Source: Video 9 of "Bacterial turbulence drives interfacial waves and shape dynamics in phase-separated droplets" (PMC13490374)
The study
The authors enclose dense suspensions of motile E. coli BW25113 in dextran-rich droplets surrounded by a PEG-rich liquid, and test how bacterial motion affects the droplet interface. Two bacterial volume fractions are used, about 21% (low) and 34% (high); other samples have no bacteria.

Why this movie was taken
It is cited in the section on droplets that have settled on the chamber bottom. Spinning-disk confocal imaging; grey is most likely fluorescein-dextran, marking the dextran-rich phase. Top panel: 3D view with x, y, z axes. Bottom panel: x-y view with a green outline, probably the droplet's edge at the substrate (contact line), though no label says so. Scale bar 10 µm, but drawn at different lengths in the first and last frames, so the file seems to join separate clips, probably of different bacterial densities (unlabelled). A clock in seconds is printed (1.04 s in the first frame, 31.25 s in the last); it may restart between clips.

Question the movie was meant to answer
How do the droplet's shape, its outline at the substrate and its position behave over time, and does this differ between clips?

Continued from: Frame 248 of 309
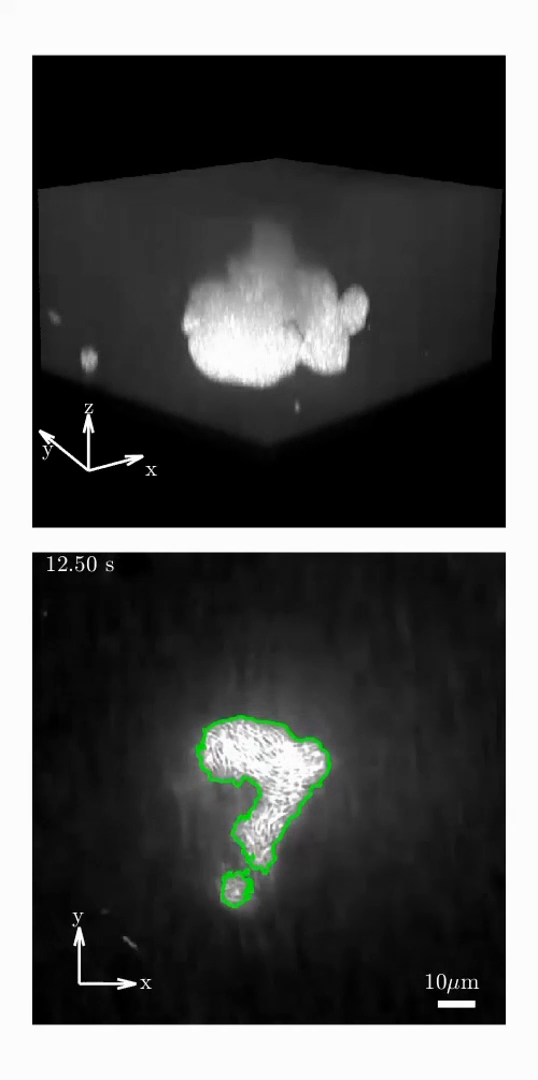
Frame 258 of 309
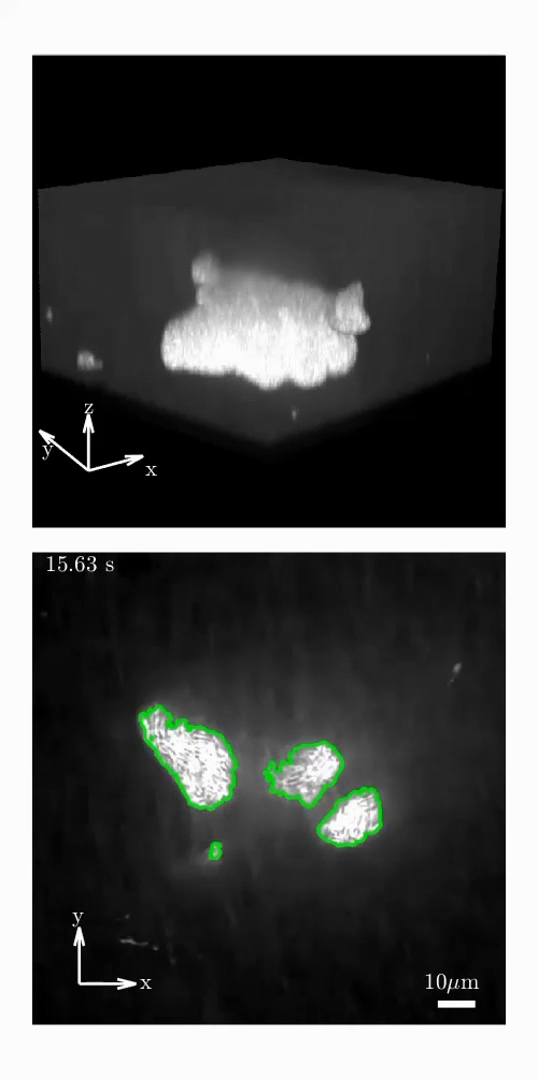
The bacteria probably flatten the drop and spread it sideways, while its underside lifts off the glass between several separate feet. Above, the central peak sinks over about 2 s and the body becomes a broad, low slab, which suggests that dextran-rich liquid is redistributed sideways. One flank grows a knob on a narrow neck within a second, and the small gap between the lobes closes.

On the glass, the hook first bends into a V with a nearly enclosed notch, then splits by 14.58 s. A dim tongue remains between the two main parts, as expected if the interface barely touches the imaged plane. By 15.63 s there are three patches spanning about 65 µm, plus a speck. The body above them looks continuous with a scalloped underside, which strengthens the arch reading over fragmentation. Tension's gathering was therefore brief.

The outlying contact beyond the stalk vanishes, and a smaller one appears roughly 10 µm away, more like a touching foot than a shed bud.

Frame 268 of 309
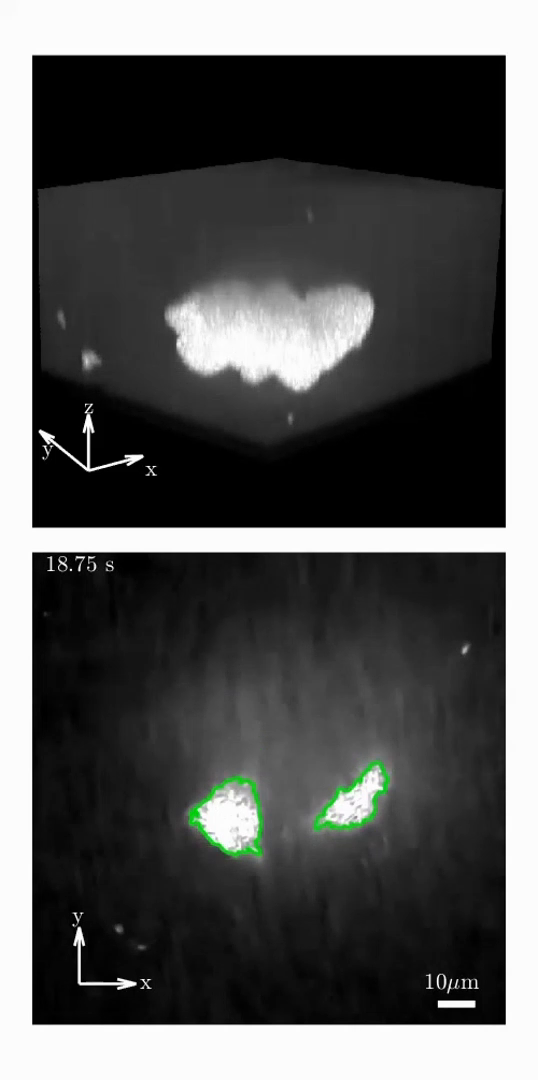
The bacteria probably keep redistributing dextran-rich liquid within one connected body, which now lifts much of its underside off the glass, so the flattening and spreading did not last. At 16.67 s the footprint branches: the larger patch extends an upper lobe joined by a thread and a foot below, while the other two patches become one. Within the next second the upper lobe loses contact and leaves only a faint haze where it touched, which fits lifting better than pinching off. By 18.75 s two feet remain, roughly 22 by 20 µm and 26 by 12 µm, and total contact area has fallen to about 55%.

Above, the recently formed knob on its narrow neck is gone within a second, probably drawn back into the body, since no free drop appears in its place. The knob on the opposite flank sharpens to a spike, thickens into an upright lobe, then blends into the body. The body ends broad and overhanging, wider than its base, as expected if the liquid lost from the contacts moved upward.

Away from the feet, the filament left on the glass about 9 s before breaks into two or three bright specks, as tension is expected to do to a thin liquid thread.

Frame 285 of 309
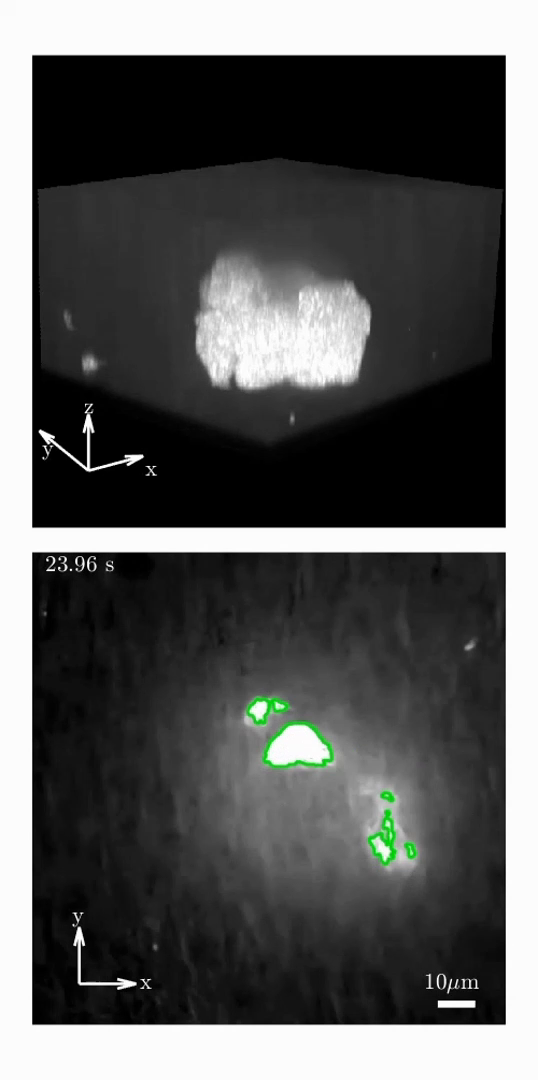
The drop changes its footing by lowering some parts of its underside and raising others, probably as the crowded bacteria keep redistributing liquid within one connected body. A dim patch of dextran haze beside the two existing feet at 19.79 s becomes a touching speck by 20.83 s and a foot about 10 µm across a second later. This order supports a lobe descending from the body over a separate drop already sitting on the glass.

One original foot shrinks and is gone by 22.92 s. The other broadens, bends and stretches into a pinched strip, then breaks within a second into a half-moon about 19 by 13 µm and a ragged cluster roughly 15–20 µm away. The newly descended foot survives, nearly touching the half-moon. Haze around the cluster suggests the interface is only just touching there. Contact area falls by about a third, and its centre moves some 10–15 µm, more by swapping feet than by sliding.

Above, the body draws in sideways and becomes taller and notched, with no shed drop visible. The half-moon looks uniformly bright because the display saturates as the contacts shrink, so its missing streaks say nothing about where the cells are.

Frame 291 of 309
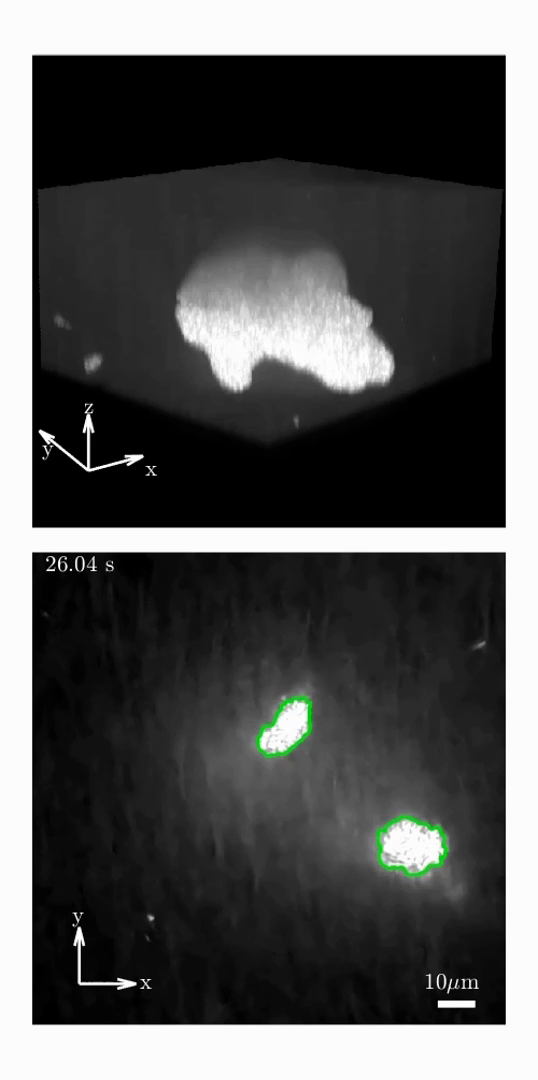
The bacteria probably keep pushing liquid into two legs while the underside between them rises, so the drop now stands as a visible arch. A notch beneath the body at 25.00 s opens within a second into a broad gap bridged by continuous dextran-rich liquid. This directly supports reading the separate contacts as feet of one drop. The ragged cluster fills in to an oval about 20 by 13 µm, then broadens to 20 by 16 µm, as expected for a leg that was only just touching and is pressed down.

The half-moon shrinks and gains a forked prong where two small contacts had lain, probably having joined them. One second later the prong is gone, leaving an oblique foot about 20 by 12 µm. The feet's centres separate from about 36 to 46 µm, so the legs splay rather than the whole drop travelling.

Bacteria-sized gaps show again in both feet as less of their signal is saturated, so the cells were probably there all along. Above, the top notch fills into a broad dome.

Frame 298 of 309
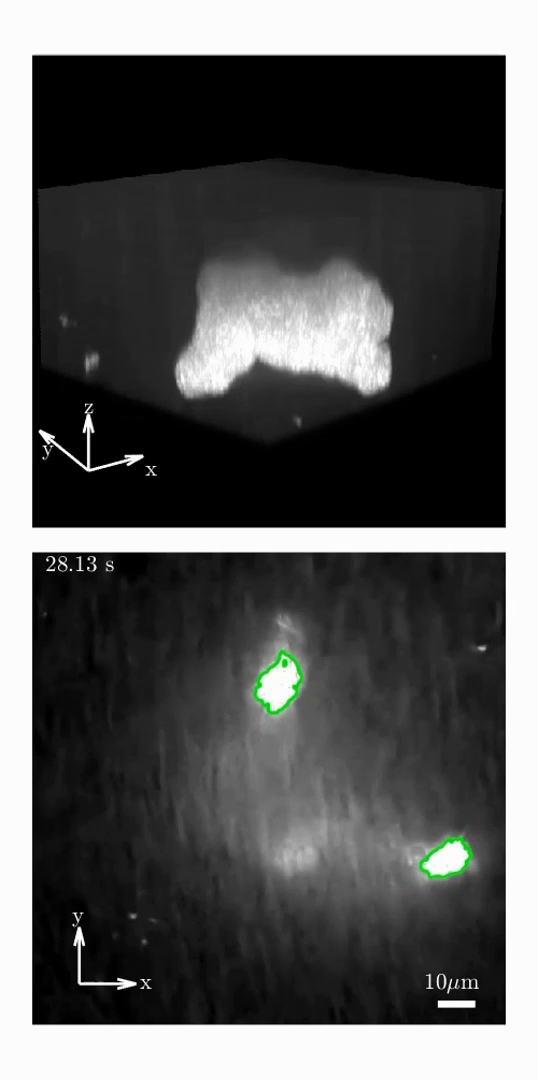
The crowded bacteria probably drive the two legs further apart while the body between them stays continuous. The feet's centres separate from about 46 to 65 µm, each moving roughly 10 µm but in different directions, so the drop is stretched more than carried along. Above, the arch widens, and the dome becomes a broad body with two raised shoulders.

The lower foot appears to shift by spreading outward and peeling behind: it stretches to about 23 by 15 µm, then withdraws to 15 by 10 µm, leaving haze on its inner side. The upper foot curves into a narrow strip, then shortens. Contact area falls by about a third, mostly in the last second.

A new hazy patch about 12 µm across appears away from both feet, probably a third lobe descending, though it has not touched.

Streaks fade again in both feet just as the contact area reaches its lowest value in the clip so far. The display brightens and saturates whenever contacts shrink, which accounts for the fading without any loss or turning of cells.

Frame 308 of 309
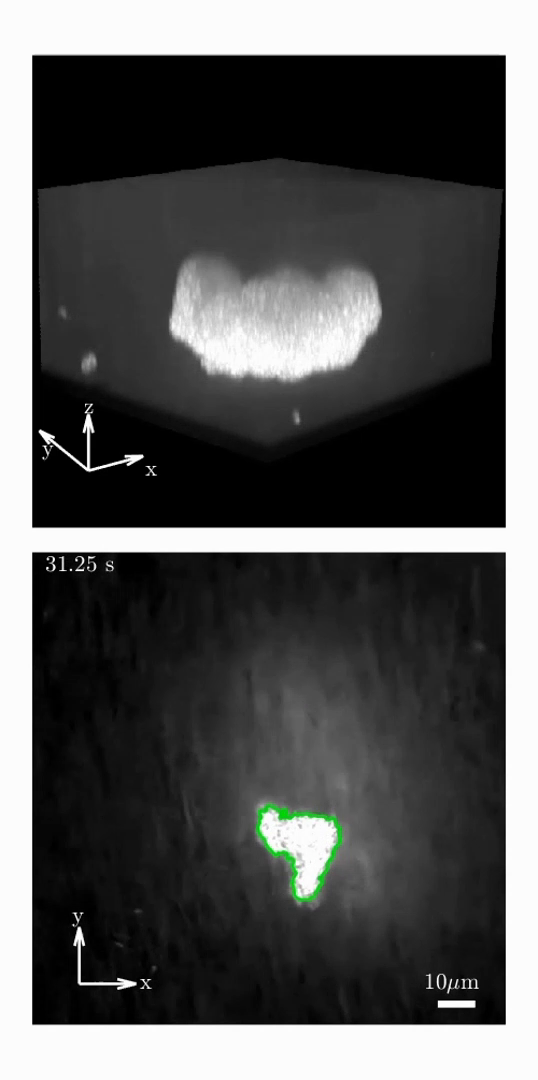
The high-density drop lets go of both splayed legs and comes to stand on a new central one, so the stretching reported last time was brief. The hazy patch that had not yet touched becomes a foot about 25 by 13 µm within a second, confirming that it was a descending lobe, and for that moment the drop has three feet and nearly twice the contact area. The outer lower foot is gone a second later, and the upper foot shrinks and then disappears, leaving one hooked contact about 22 by 25 µm. Above, the arch fills in to a blunt base while the top divides into three rounded lobes. The crowded bacteria are probably still redistributing liquid, with tension helping to draw in the legs.

The contact centre shifts by roughly 25 µm, but the body stays in much the same place, so this is not clear travel. Bacteria-sized gaps can be seen in the feet again, as expected when larger contacts saturate the display less.

The first drop mostly wobbled on one footprint, whereas this one repeatedly splits and regroups its contacts. That fits stronger activity at high density, though its larger size also favours deformation.

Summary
Swimming E. coli probably push on a dextran–PEG interface whose tension is low enough to yield to them. Tension gathers each drop, while the bacteria keep deforming it.

The first drop, titled low density, stays compact. From 1.04 to 31.25 s it changes between round, leaning, egg-like and pear-like forms within seconds. Its single footprint shrinks from about 21 µm to 15 by 13 µm, recovers, and turns its long axis repeatedly. A small neighbour touches its flank for much of the clip and is no longer distinct at 31.25 s, having merged or become hidden.

The clock then restarts for a drop titled high density. By 4.17 s it has side arms and four contacts. Its neck thins almost to a point near 6 s but recovers by 9.38 s, while a retreating foot leaves a thin filament on the glass. The drop flattens near 15 s, stands on two feet at 18.75 s, and opens into an arch by about 26 s. It ends at 31.25 s three-lobed above one hooked contact. Its feet probably come and go as lobes of one body touch and lift.

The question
The movie answers this partly. The first drop wobbles as one rounded body on one fluctuating footprint; its centre wanders a few micrometres without sustained travel (frames 41–186). The second is branched or lobed throughout, and its footprint splits, rejoins and swaps feet (frames 211–308). Its contact centre can jump 10–25 µm in seconds, mostly because feet change while the body stays in much the same place.

So the clips differ clearly in size of deformation and in footprint continuity. Attributing this to density is less secure from this movie alone: there is one drop per condition, the second is larger, and no cell-free control appears. The same study's other recordings favour density: low-density drops up to roughly 35 µm across wobble but stay rounded (Movie 2), while high-density drops, including some small ones, bend, neck and grow filaments (Movie 8). The image contrast seems to be rescaled at each time point, so brightness and streak visibility cannot be compared between moments.

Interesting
First, bacterial alignment may set the direction of elongation. In the low-density drop, dextran streaks tend to lie along the footprint's long axis whenever it is clearly elongated, more than chance pairing would give. In the high-density drop, streaks form curved bands with a seam between orientations (4.17 s) and show no single direction across a footprint, sometimes running across an extension. Domain boundaries or defects might set where its arms form, but that link is a guess. Fluorescent cells imaged alongside the dextran could test whether orientation predicts protrusion.

Second, thin parts outlast expectation. The high-density drop's neck thickens again instead of breaking (about 6–9 s), and the filament on the glass shortens from about 25 µm and lasts some 9 s before it becomes a few specks (7–17 s). Flow of cells and liquid might refill the neck, and cells or contact with the glass might steady the filament. Confidence is moderate that the filament detached, lower for the neck, whose true width the 3D view could hide. Tracer beads, and comparison with a non-motile motA mutant, would help.

Third, the first drop's neighbour stays apposed for many seconds before disappearing. A slowly draining PEG-rich film might delay fusion, and bacterial pushing might finally rupture it. Confidence in fusion is low. Labelling the two drops differently and looking for content mixing, with motile and non-motile cells, would settle it.

